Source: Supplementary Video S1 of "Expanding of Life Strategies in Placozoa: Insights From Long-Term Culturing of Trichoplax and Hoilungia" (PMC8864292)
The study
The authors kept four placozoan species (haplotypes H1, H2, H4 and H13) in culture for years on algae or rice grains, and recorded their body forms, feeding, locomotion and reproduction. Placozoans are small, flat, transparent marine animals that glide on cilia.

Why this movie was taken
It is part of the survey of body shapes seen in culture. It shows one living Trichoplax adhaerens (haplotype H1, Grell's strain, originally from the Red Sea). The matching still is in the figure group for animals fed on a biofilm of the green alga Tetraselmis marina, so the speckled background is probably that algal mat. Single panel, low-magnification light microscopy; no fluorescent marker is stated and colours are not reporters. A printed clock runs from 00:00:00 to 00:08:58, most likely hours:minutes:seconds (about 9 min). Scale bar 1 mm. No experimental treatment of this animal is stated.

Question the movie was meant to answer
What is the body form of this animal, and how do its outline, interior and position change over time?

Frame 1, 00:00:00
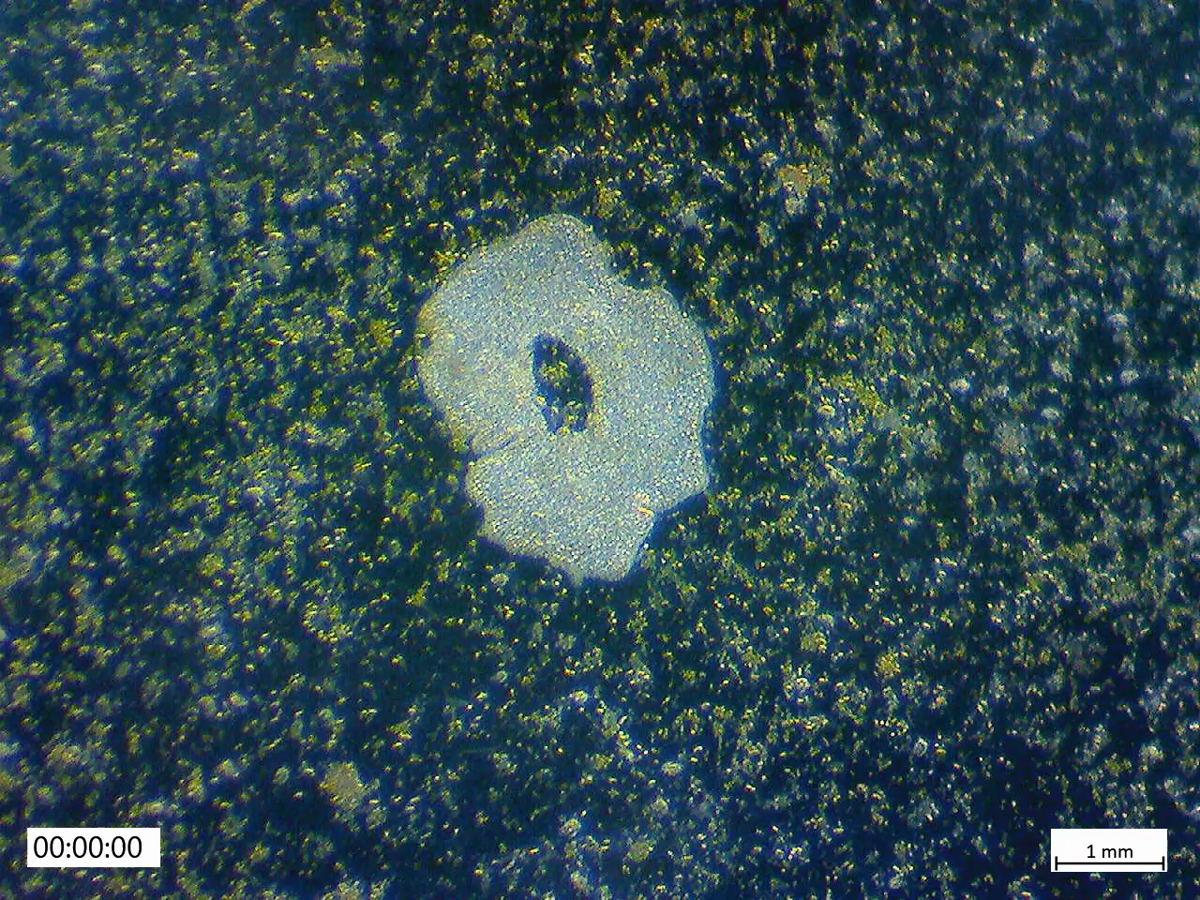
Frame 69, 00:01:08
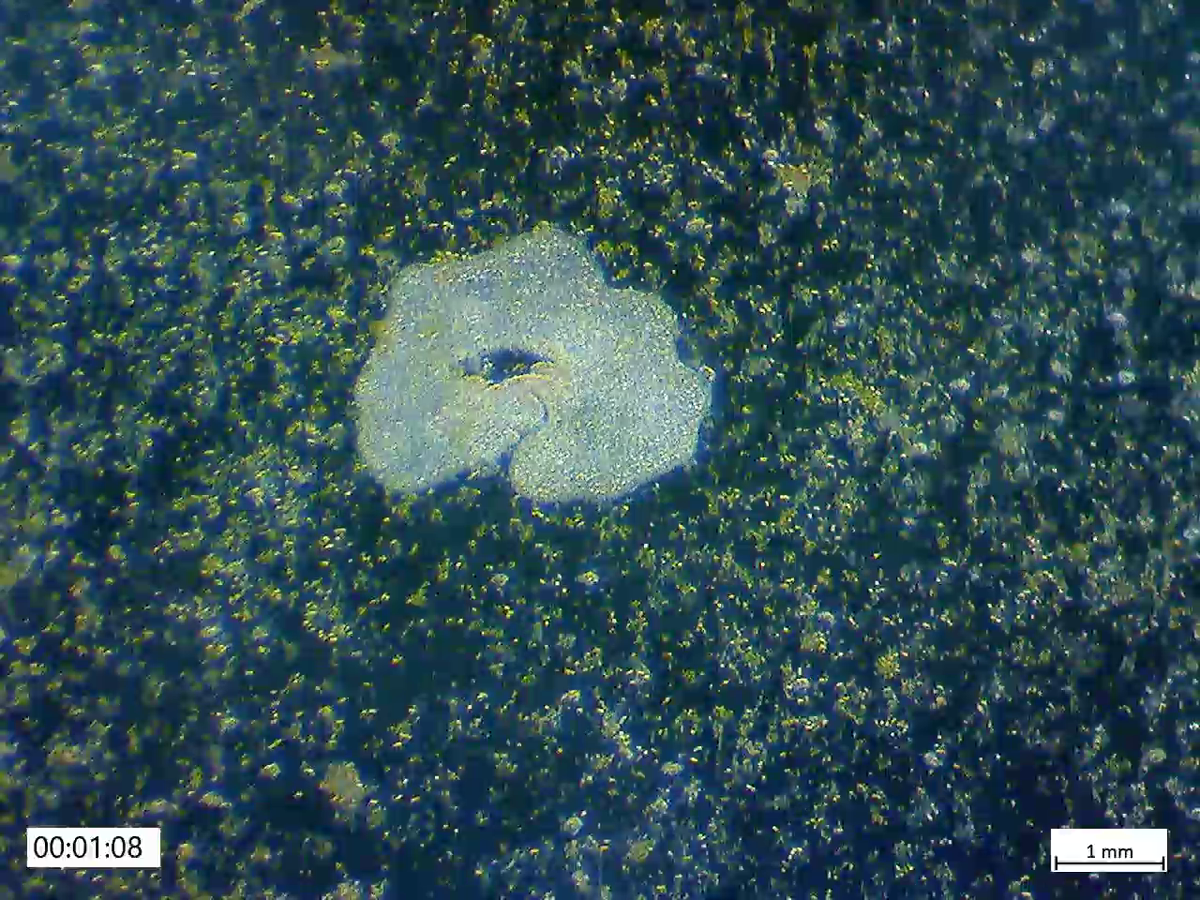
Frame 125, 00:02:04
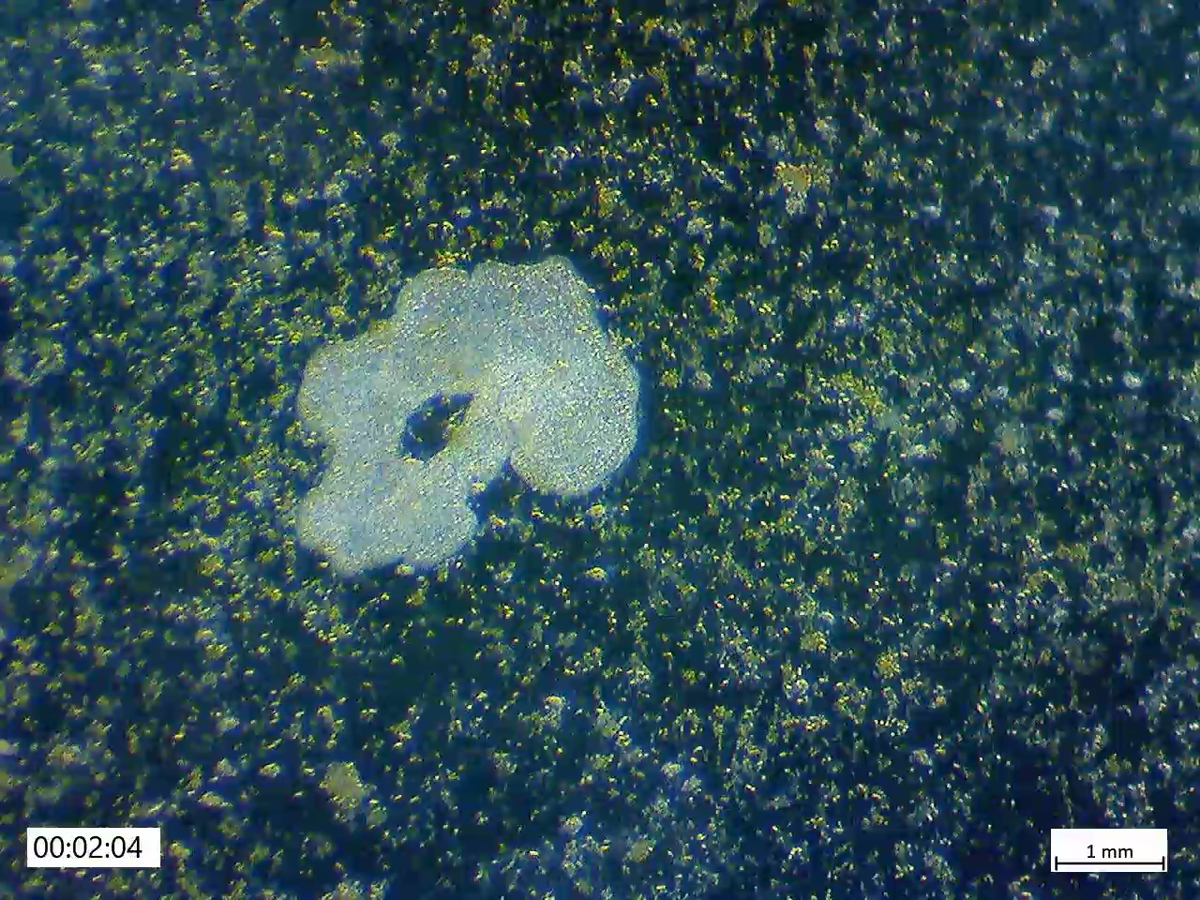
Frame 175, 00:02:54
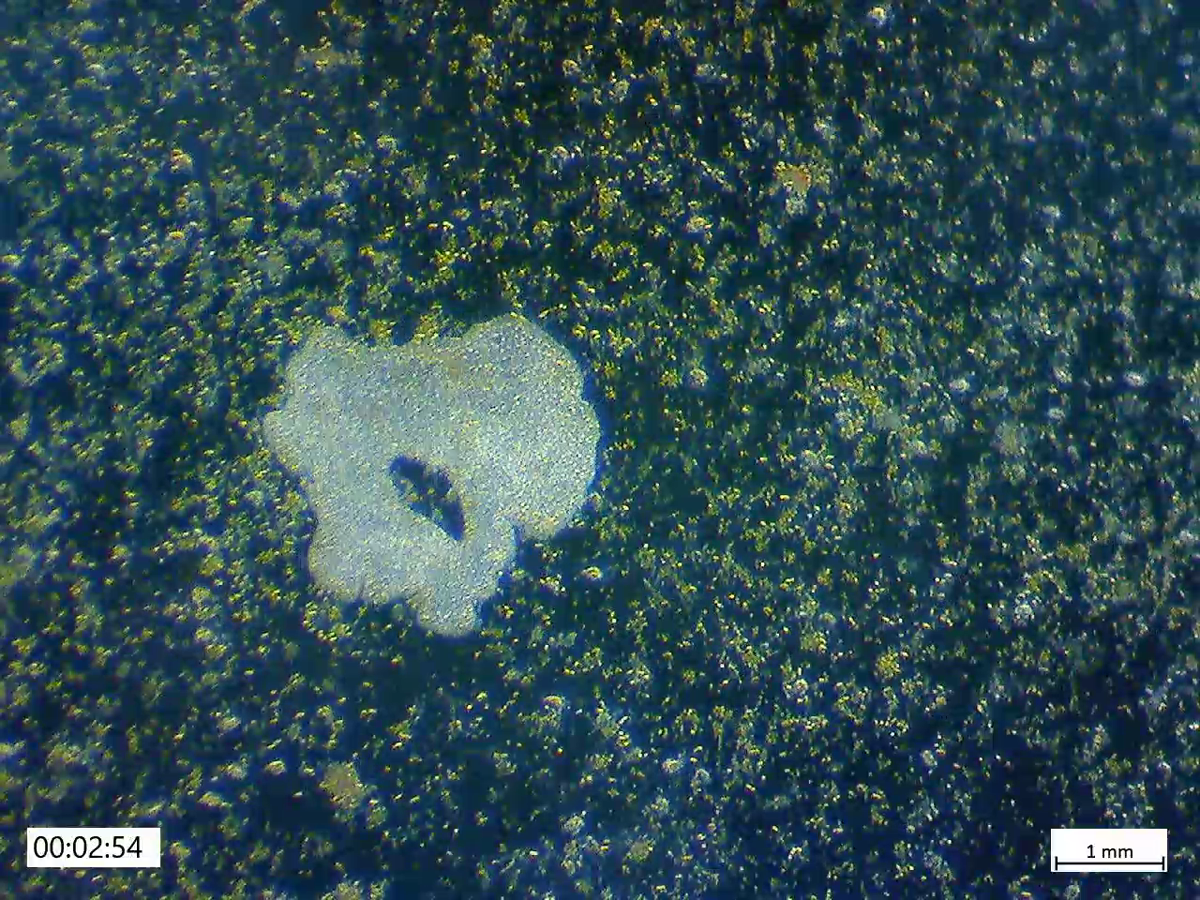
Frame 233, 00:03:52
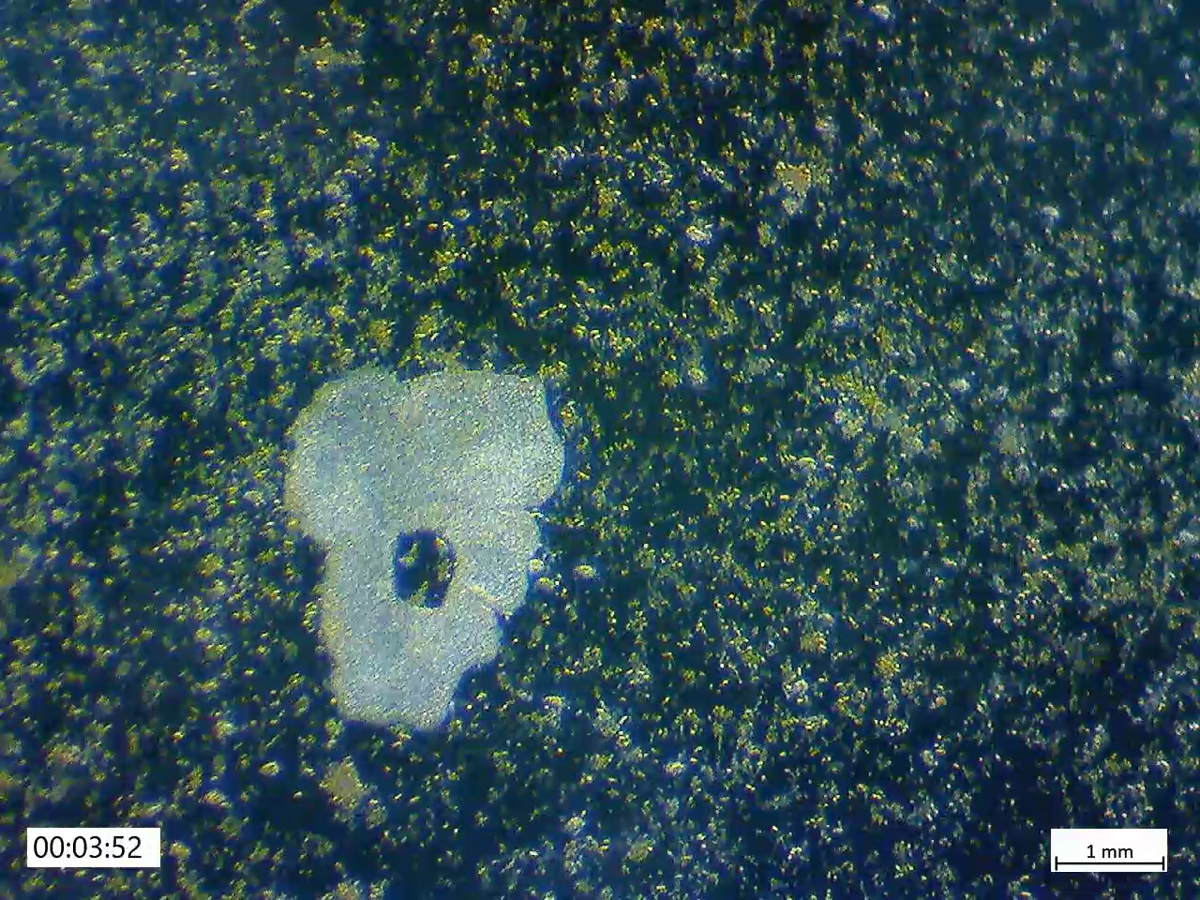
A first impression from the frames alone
Deep clefts keep returning on the same flank and point at the opening, as if that bridge held a soft seam. Seen: a line or notch aimed at the opening appears on the cleft-side flank at the start, as a curved line around 00:01:00-00:01:35, as a thin gap around 00:02:18, as a sharp line near the opening around 00:03:50, and as a crease around 00:05:38-00:06:40. Each time it fades without breaching the ring. My notes put this down to local crowding, but other crowded flanks mostly give shallower notches. Inference: the bridge could be a mechanically distinct seam, for example where two arms of a C-shaped animal once met, or simply the thinnest and most easily buckled part of the ring. The first option would bear on how the ring arose. Whether the same cells crease each time is not resolved.

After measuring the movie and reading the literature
Folds beside a placozoan's hole use several lines
A flat placozoan with a hole through its body folds repeatedly on one side of the hole, but the folds fall on at least three different lines of tissue, some of them reused, so one fixed weak seam does not explain them and ordinary buckling is more likely.

This flat Trichoplax has a hole through its body and glides on an algal mat. The first reader saw creases returning on one side, aimed at the hole, and suggested a soft seam or simply the most easily buckled part. What could not be tested comes first: stress was not measured, no tissue was marked, and only one ringed animal was filmed. The thin-bridge idea also failed its one test, since notch depth did not follow local width.

The creases are real: the camera is steady and they appear in sharp frames. The list of returns is not right. From frame 1 to about 176 there is one cleft that becomes a curved fold and then a notch. I could place six episodes on this flank, on at least three lines of tissue.

Of the five later episodes, two opened new lines. By frame 204 the crease of frame 192 should lie about 60 px, half a millimetre, from the crease actually there. From 212 two creases sit together, each 45-55 px from where the first cleft's line should be at frame 224. Visible notches were followed with 5-20 px error over such intervals. One fixed seam is therefore not supported.

The other three episodes count the other way. The 184-192 crease lies within 16 px of the first cleft. The 204-240 line vanishes for about 50 frames and a crease returns at 300-306 within about 6 px of the prediction, then at 310 and 339 within 12 and 20 px. A fold may thus reopen where it last formed. A lasting boundary between lobes would look the same, and the tracker erred by 49 px on another notch over 86 frames.

Other flanks carry notches of similar depth, though the first cleft is the deepest in its period and only this flank shows folds running nearly to the hole. Video 3, one animal with no visible through-hole and, by its caption, a swarmer beneath, also folds repeatedly on one flank. Supplementary Figure S3 shows clefts changing within minutes.

The best account is buckling on several shifting lines beside an off-centre hole, some of them reused; that compression causes it is inference. The paper reports the hole, and the passages read say nothing on creases (Figure 1E). The nearest opened paper, PMC10089153, concerns coordination and cites microfractures. What is left as new is a description in one animal, so I score it low.

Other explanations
(a) Fold memory, a recent line reopening: about 25%, compatible with buckling. For: line b returns at 300-306 within about 6 px, and at 310 and 339 within 12 and 20 px, after a gap of about 50 frames. Against: smooth-flow tracking can be 49 px wrong over 86 frames (top notch 224 to 310), and a persisting lobe boundary would give the same match.
(b) One fixed seam from fused C-shaped arms: about 4%. For: line 1 is long-lived and the 184-192 crease returns to it; creases reach towards the hole. Against: lines a and b are 45-60 px from line 1 and coexist; no fusion filmed.
(c) Partial tears that reseal: about 5%. For: dark slits in 62-93 and 139. Against: many lines show bright and dark relief as a fold would; the ring never opened in the frames viewed.
(d) Artefact of codec, focus or lighting: below 1%.

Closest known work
Nearest opened: PMC10089153 (passages), growth reduces coordination in T. adhaerens; it cites Prakash, Bull and Prakash (Nat Phys 2021) for loss of coordination causing epithelial microfractures that matter in fission. Same: movement stressing the sheet. Differs: fractures, not folds beside a hole. The Nat Phys paper itself was not found or opened, so novelty against it is not settled. PMC8864292 (passages): same movie, hole reported, creases not in what I read. PMC10133484 (passages): feeding cycles with churning, edge detachment and contraction; no creases found. PMC11751234 (passages): nothing on holes or seams found. Left as new: only the description, in one animal, of several fold lines beside a hole, one of them apparently reused. Searches 11, 12, 14, 15, 29, 30, 36 gave no paper on this.

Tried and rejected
Long-lag texture matching: correlation 0.42 at 1 frame, 0.13 at 5, 0.05 at 10, about 0 at 20, no better than static from lag 5. Tracks therefore rest on smooth flow, checked on visible notches: about 5 px (139 to 162), 16 px (162 to 176), 18 px (62 to 93), 19 px (top notch 224 to 262), but 49 px (224 to 310). Some margin seeds leaked into the background and stuck (A93out, L416 backwards) and were not used. Angles corrected for mean rotation spread widely, but the tissue shears, so they were not used as tissue positions. Bridge width as predictor of notch depth: no correlation. My earlier draft underweighted the reuse of line b; the 240-to-300 prediction from a check is now counted. A check ran out of memory and a check returned nothing.

